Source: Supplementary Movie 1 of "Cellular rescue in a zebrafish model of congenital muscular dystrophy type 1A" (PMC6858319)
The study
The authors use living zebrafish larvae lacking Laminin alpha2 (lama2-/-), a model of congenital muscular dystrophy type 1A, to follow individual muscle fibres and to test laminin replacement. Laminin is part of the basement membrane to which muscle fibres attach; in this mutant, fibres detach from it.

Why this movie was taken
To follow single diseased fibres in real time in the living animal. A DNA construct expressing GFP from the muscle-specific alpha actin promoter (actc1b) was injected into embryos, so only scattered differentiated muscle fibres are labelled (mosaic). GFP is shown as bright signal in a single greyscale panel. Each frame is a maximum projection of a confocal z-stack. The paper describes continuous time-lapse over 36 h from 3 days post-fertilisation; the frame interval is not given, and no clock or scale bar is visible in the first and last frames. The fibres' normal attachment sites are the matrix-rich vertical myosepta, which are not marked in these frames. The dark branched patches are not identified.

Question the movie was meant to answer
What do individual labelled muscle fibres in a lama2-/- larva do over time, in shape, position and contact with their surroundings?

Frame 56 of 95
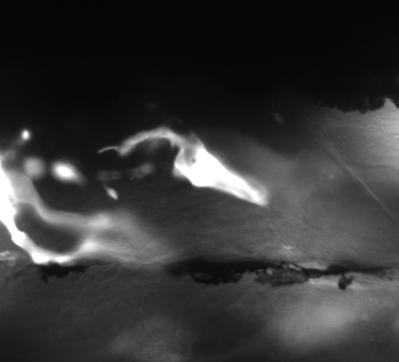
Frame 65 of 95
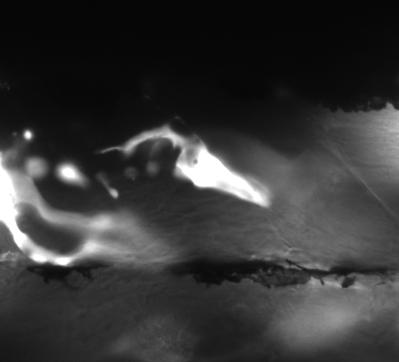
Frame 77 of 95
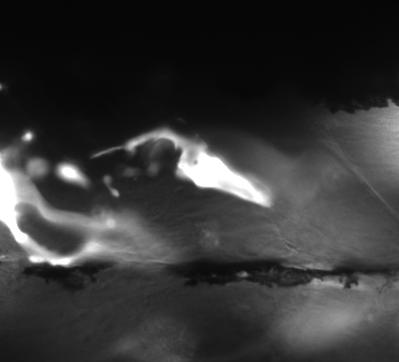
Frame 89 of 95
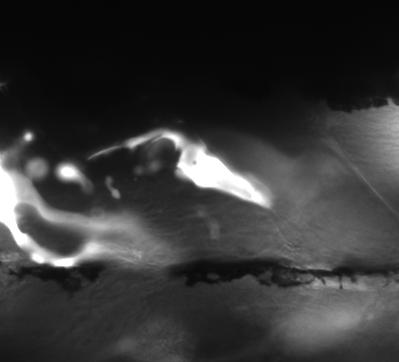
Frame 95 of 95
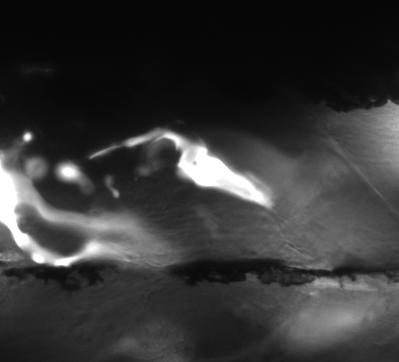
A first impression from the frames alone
The advancing tip stops near a possible segment boundary, as a reattaching fibre would. Seen: the tip advances until about frame 82, then holds to the end. It ends close to the course of a faint oblique line visible over the hooked branch mainly in earlier frames. The tapered end meets another oblique line that is clearest late. Known: fibre ends anchor at the myosepta, and adhesion complexes other than those using Laminin alpha2 exist there. Inference: the fibre may have regained its segment span and anchored through other matrix or receptors. If real, spontaneous reattachment would mean these fibres remain rescuable by laminin replacement. The lines are unlabelled and contact is not resolved.

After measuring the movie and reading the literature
Diseased fibre regrows and slows near segment boundary
In one laminin-deficient fish, a detached muscle fibre grows a thin arm that slows almost to a stop close to where the authors draw the segment border; they already report it as reattachment, but the movie itself does not show contact.

In larvae lacking Laminin alpha2, muscle fibres tear away from the segment borders, the myosepta. The question is whether this fibre's growing arm truly stops, and whether it stops at such a border. The evidence is 1 tip of 1 fibre in 1 movie. Contact and adhesion cannot be tested here: there is one channel, no matrix marker and no depth.

What counts against anchoring comes first. The tip had already paused in frames 54-66, about as slowly as at the end, and then grew 9 pixels further. No line is resolved beside the tip: ridge contrast is about 2% or less, against 7-17% for the clear far-right line by the same measures. That area is nearly free of GFP, so a border could be there unseen. The background edge that seemed by eye to line up with the tip did not hold up when measured. The tapered end shifts by up to 7 pixels, and the late line below it was found by one measure but not by a second. The filament straightens before the final stop, so straightening does not show tension from a final attachment.

The near-stop itself is real. The tip travels about 48 pixels; its speed falls from 0.67 px/frame in frames 66-82 to about 0.09 afterwards. Nearby tissue is stable to about half a pixel. The hold is 13 frames, perhaps five hours if 95 frames span 36 h.

The paper supplies the landmark. Figure 1a is made from this movie, draws both myosepta as dashed lines and marks this tip as reattached. Mapped onto the movie, the tip closes from 49 pixels to about 4-5 pixels from the left line, and the tapered end stays within 3.7 pixels of the right one. These lines are the authors' drawing, so this supports position and is not independent proof.

The best reading is that the arm reached the opposite myoseptum (about 75%) and probably attached (about 60%). A further pause cut off by the end of the movie is the main rival.

None of this is new. The paper's text, Figure 1a and movie legend state the reattachment, and separate tracing found 17 of 22 surviving fibres reattached. The abstract draws the therapeutic inference. Normal developing fibres stop at segment borders by boundary capture, in which laminin takes part. The one other movie opened is a rotating still, so repetition is untested. What remains is a two-step tip speed in one fibre.

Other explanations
1. Another pause in stepwise extension, cut off by the movie's end: about 27%. For: the frames 54-66 pause was just as slow and was followed by 9 px of growth. Against: this one falls at the drawn myoseptum.
2. Tip blocked by or touching the neighbouring bright body: about 10%. For: it lies within about 20 px. Against: a dark gap remains in the projection.
3. Drift, focus or display: about 3%. Against: local tissue stable to about 0.5 px; near-stop present at thresholds 20 and 30.
The late line at the tapered end may simply have come into focus or depth range; not resolved.

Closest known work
Nearest: PMC6858319 (source, opened): same fibre, tip, boundary and conclusion; lacks only a tip-speed plot.
PMC2543113 (opened): normal zebrafish fast fibres elongate by protrusion and filling until both ends reach the boundary and stop ('boundary capture', laminin one of the cues). Same kind of stop; differs in being embryonic development, not regrowth of a detached lama2-/- fibre.
PMC7364686 (opened): review restating the reattachment and linking increased survival and regeneration of detached fibres to lama4 upregulation.
PMC3479101 (opened, passages): detachment and adhesion in dag1 morphants; no reattachment tracking in the passages read.
PMC3428294, PMC5328290, PMC4633184: search results only, not opened.
Left as new: only the two-step tip speed in 1 fibre.

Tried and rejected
First tip tracker was clipped at y=149 and gave a false retraction; discarded. Thresholds 10 and 15 in a check merged the tip with the neighbouring body late; discarded. The ridge measure just below the tip (tip_below) was contaminated by bright beads; not used. Searches for a line at the tip found none. The background-texture edge as support for a boundary was withdrawn after measurement. My earlier statement that the tapered end stays within 1 px of the drawn line was wrong: up to 3.7 px. Straightening as proof of anchoring rejected because it precedes the stop.

